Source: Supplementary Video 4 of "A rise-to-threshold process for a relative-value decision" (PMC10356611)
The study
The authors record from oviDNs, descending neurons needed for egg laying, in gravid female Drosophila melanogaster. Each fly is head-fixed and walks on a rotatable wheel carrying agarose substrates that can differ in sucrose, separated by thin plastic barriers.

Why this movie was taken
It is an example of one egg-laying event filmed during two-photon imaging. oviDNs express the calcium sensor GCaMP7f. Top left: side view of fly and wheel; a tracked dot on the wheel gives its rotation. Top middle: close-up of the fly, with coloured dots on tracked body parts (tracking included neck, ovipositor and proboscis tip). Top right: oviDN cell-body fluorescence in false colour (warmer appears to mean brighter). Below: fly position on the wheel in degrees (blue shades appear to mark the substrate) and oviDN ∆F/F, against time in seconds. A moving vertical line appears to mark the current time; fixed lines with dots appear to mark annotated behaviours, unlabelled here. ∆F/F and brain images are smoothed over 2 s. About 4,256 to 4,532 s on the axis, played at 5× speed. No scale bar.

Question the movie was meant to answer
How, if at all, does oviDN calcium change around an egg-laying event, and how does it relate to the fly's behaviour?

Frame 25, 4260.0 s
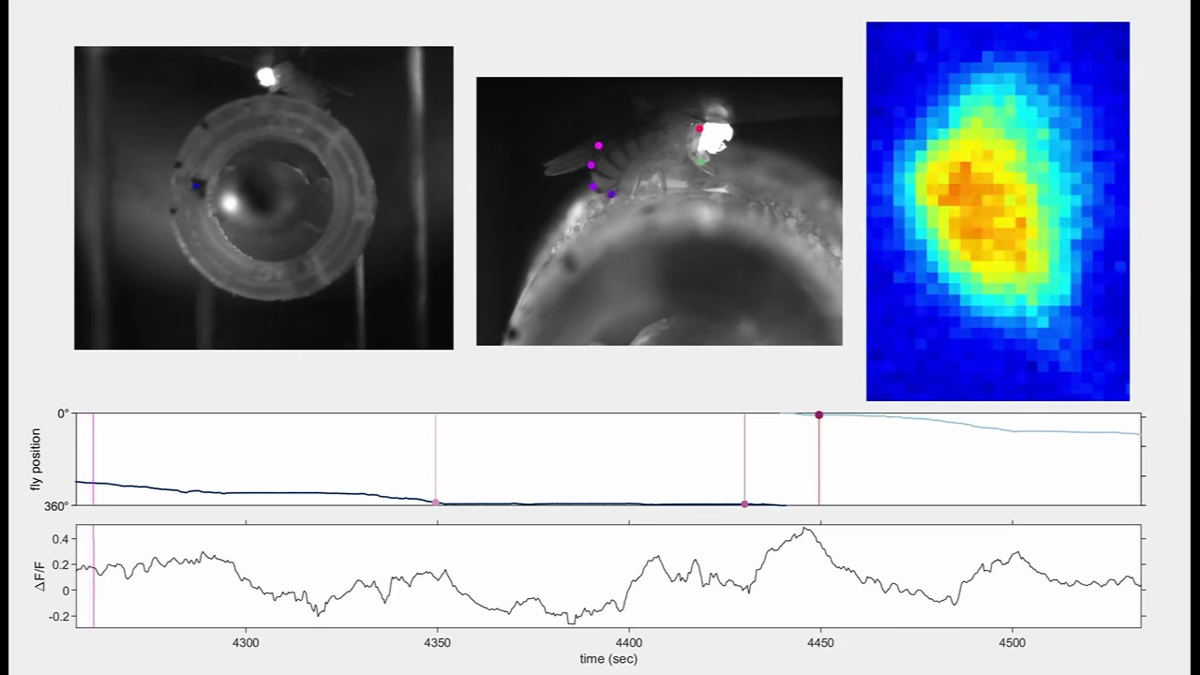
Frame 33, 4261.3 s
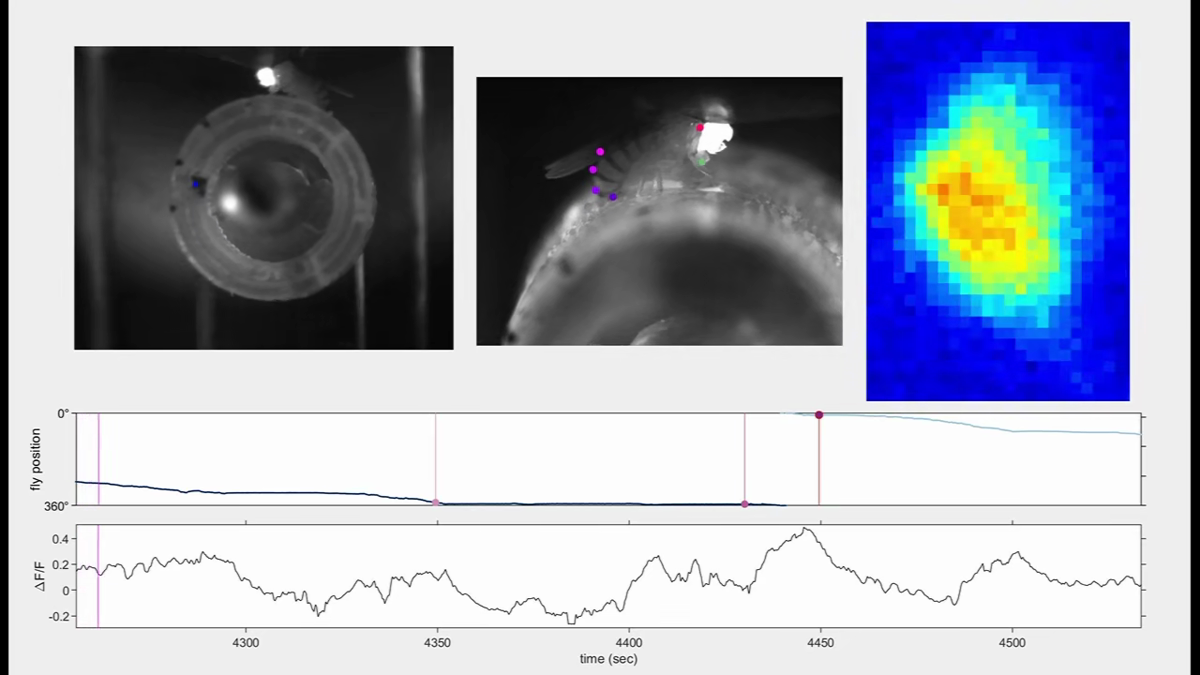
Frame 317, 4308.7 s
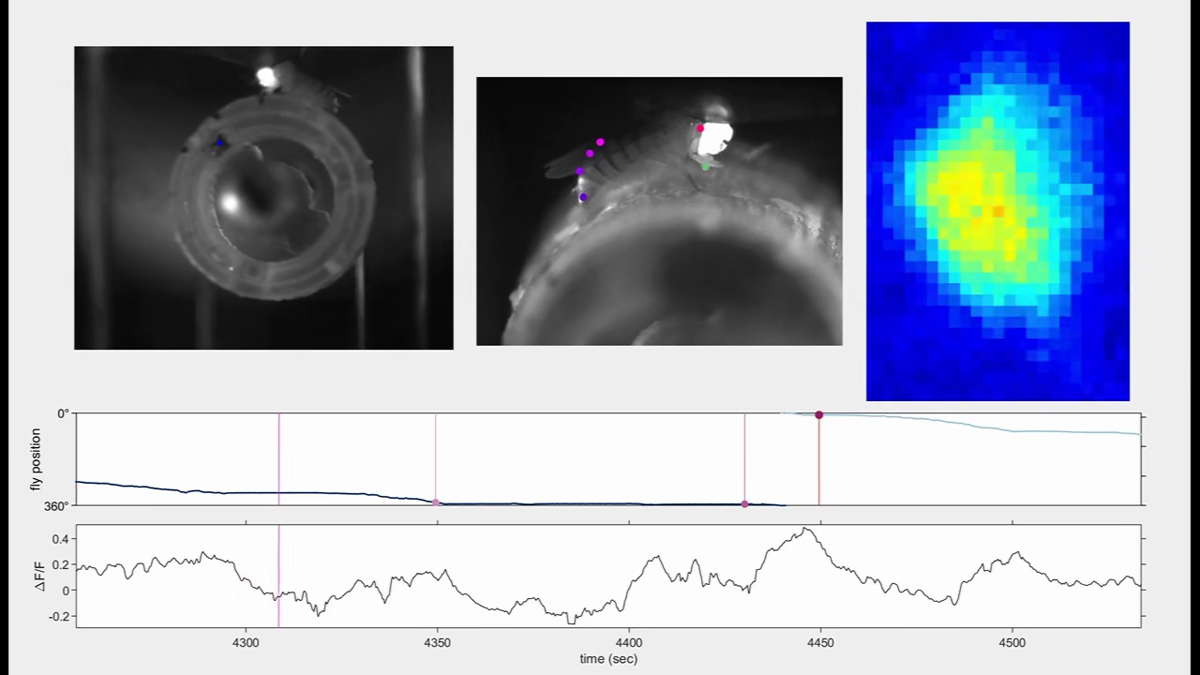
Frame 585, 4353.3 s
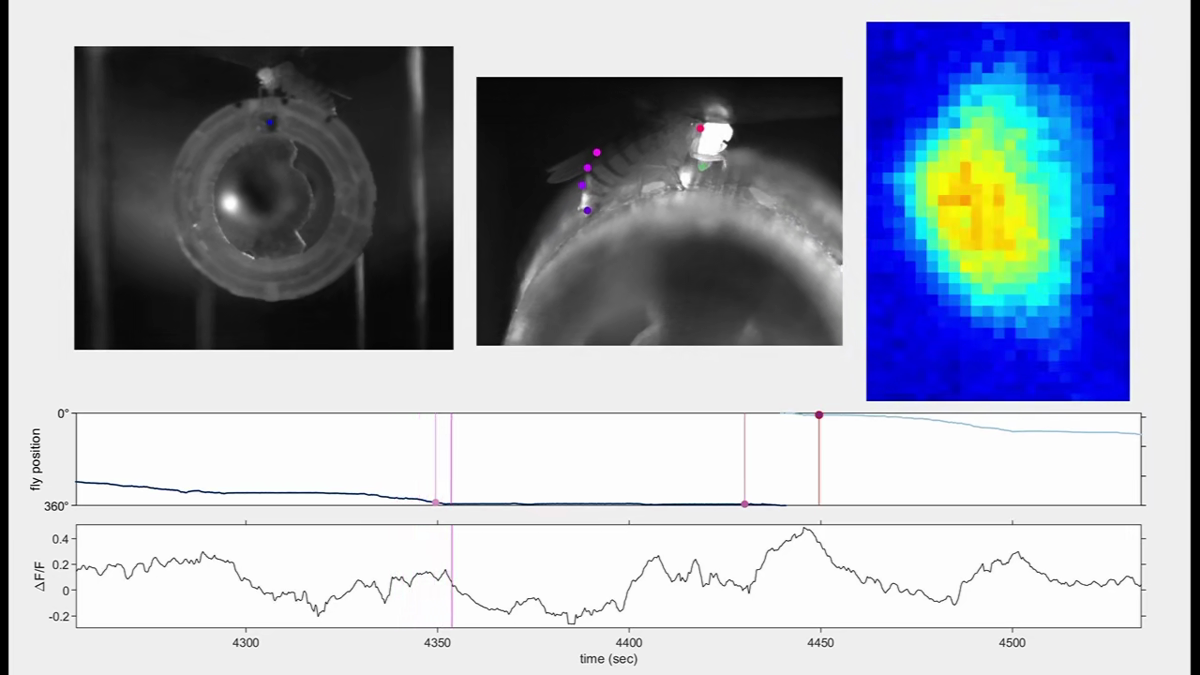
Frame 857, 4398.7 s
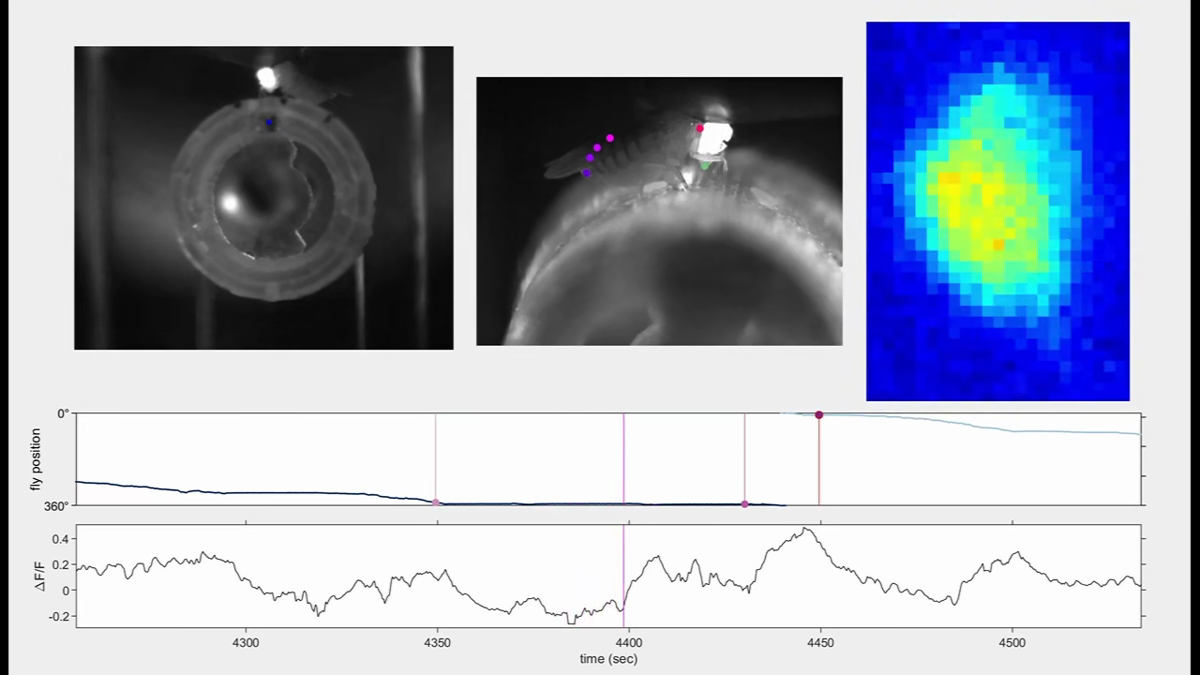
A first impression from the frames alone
A possible aborted laying cycle: the same extended abdomen and calcium fall occur twice, but only the second leads to shortening. Seen: the female twice stops with her abdomen extended down and back and a bright pale stretch near the tip, while ∆F/F falls by roughly 0.3 or more (to almost -0.2 near 4,319 s and about -0.25 near 4,385 s). After the first she curls the tip forward and walks on without leaving an egg. After the second the abdomen shortens and lifts, and laying follows. Known: published work links an oviDN dip to ovulation. Inference: the first episode may be a failed ovulation attempt, or the dip may track the extended posture or standing still rather than egg movement.

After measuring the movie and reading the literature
A possible false start before a fly's egg-laying cycle
In one recording from one fly, the female once stopped and stretched its abdomen while an egg-laying neuron dimmed, then let go and walked on without laying, half a minute before doing the same and laying an egg; whether an egg moved inside her the first time cannot be seen.

What cannot be tested comes first: the egg is not labelled in this movie, so whether one moved during the first episode is unknown, and only one such episode exists in the material.

A gravid fly readies each egg by standing still and stretching its abdomen while an egg passes into the uterus; it then shortens the abdomen, searches and lays. The authors show that oviDN calcium dips during this step, averaged over 41 laid eggs in 8 flies.

The first reader's observation is there. From 4294 to 4319 s the wheel is nearly still, the neck-to-ovipositor distance rises from 129 to 143 pixels, the pale tip is exposed and ∆F/F falls from about +0.25 to -0.18. The fly curls the tip forward within about two seconds, touches the agar and walks on; I see nothing left behind. About 25 s later the annotated ovulation begins, reaching 147 pixels and a similar fall by 4369 s. The soma hardly moves at the release, so motion is an unlikely main cause.

The strength of the calcium evidence is modest. Against random windows of equal length, the first fall has p = 0.03-0.06, and the genuine ovulation only 0.11-0.21. Falls of 0.3 or more also occur without elongation: 6 of 9 in the three imaging movies follow laying or stimulation. Cells vary by about 0.15 away from laying, and a single soma is a limited readout.

Calcium does not simply follow posture: in the second episode the minimum comes 14 s after shortening, and across 134 cells length and ∆F/F correlate weakly positively. Nor does it simply follow stillness, since it recovers during the long pause after 4372 s. I considered whether quick recovery marks an interrupted attempt. It does not hold: of two early-released bouts, the one here recovered and the one in Video 3, from the same fly, did not.

The likeliest reading, at about even odds, is a false start of the ovulation posture. A failed ovulation is one version of that and stays inference. A two-bout ovulation, or another abdominal act during ordinary calcium drift, remains possible.

The paper draws the later part of this first dip in Fig. 1g right without marking it, lists pausing and slight elongation as signs of coming ovulation, and discusses eggless peaks, not eggless dips. What is left as new is one unmarked example of a known pairing, in one fly.

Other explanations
1. One ovulation in two bouts, annotated start placed late, 20%. FOR: about 25 s between bouts; interrupted bout inside Video 3's annotated ovulation. AGAINST: the posture returns fully to bent and the fly walks between bouts.
2. Unrelated abdomen act (probing, defaecation, grooming, listed by the authors as causes of bends) plus ordinary calcium drift, 25%. FOR: cell SD about 0.15 away from laying; weak random-window p; tip touches the agar after release. AGAINST: 25 s pause and a shape close to the later ovulation; no deposit seen.
3. Calcium follows posture alone, under 5% as the full account. AGAINST: episode 2's minimum follows shortening; across 134 cells in 104 flies length and ∆F/F correlate weakly positively. A partial role is open.
4. Standing still alone, under 5%. AGAINST: during the 4372-4430 s pause ∆F/F goes from -0.26 to about +0.25.
5. Motion or focus artefact as main cause, under 5%.

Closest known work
Nearest: PMC10356611 (source, opened): same elongation with oviDN dip, averaged over 41 laid eggs (43 traces, 8 flies). New here: one elongation with a fall that was not followed directly by an egg, not marked or discussed there.
PMC10713638 (passages opened): abdominal contortions taken as ovulation; no oviDN recording and no aborted attempts in the passages returned.
PMC6549446 (passages opened): abdominal convulsions and egg-laying attempts; no neural recording in the passages returned.
PMC4425497 (passages opened): laying posture without an egg, attributed to an empty uterus; a different step.
Six title/abstract searches showed no report of failed ovulation with oviDN signals; this covers only the open part of PMC.

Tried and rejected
Posture alone and stillness alone (see rivals). Artefact (centroid nearly stable). Dropping or egg after episode 1: none visible at 4318-4336 s, though a hidden one is not excluded.
Results against my reading: (a) dip duration as a mark of completion: 1 of 2 early-released bouts recovered. (b) Upturn at release as a rule: slopes over 8 s after release +0.021, -0.003, -0.017, -0.0015, -0.018 per s, 1 of 5 positive. (c) Falls across elongations at the middle threshold: 4 of 5 bouts fell (-0.36, -0.22, -0.15, -0.07), Video 5's did not (+0.03); random-window p = 0.032, 0.19, 0.23, 0.42, 0.44. (d) Joint circular-shift p = 0.016 (main), 0.019 (Video 3), 0.57 (Video 5), post hoc thresholds. (e) Of 9 falls of 0.3 or more in three movies, 3 accompany elongation; 2 follow spontaneous egg laying and 4 follow the stimulated peaks in Video 5. (f) Video 3 bout boundaries change with threshold. The Video 5 time axis was first 50 s late, corrected in a check.

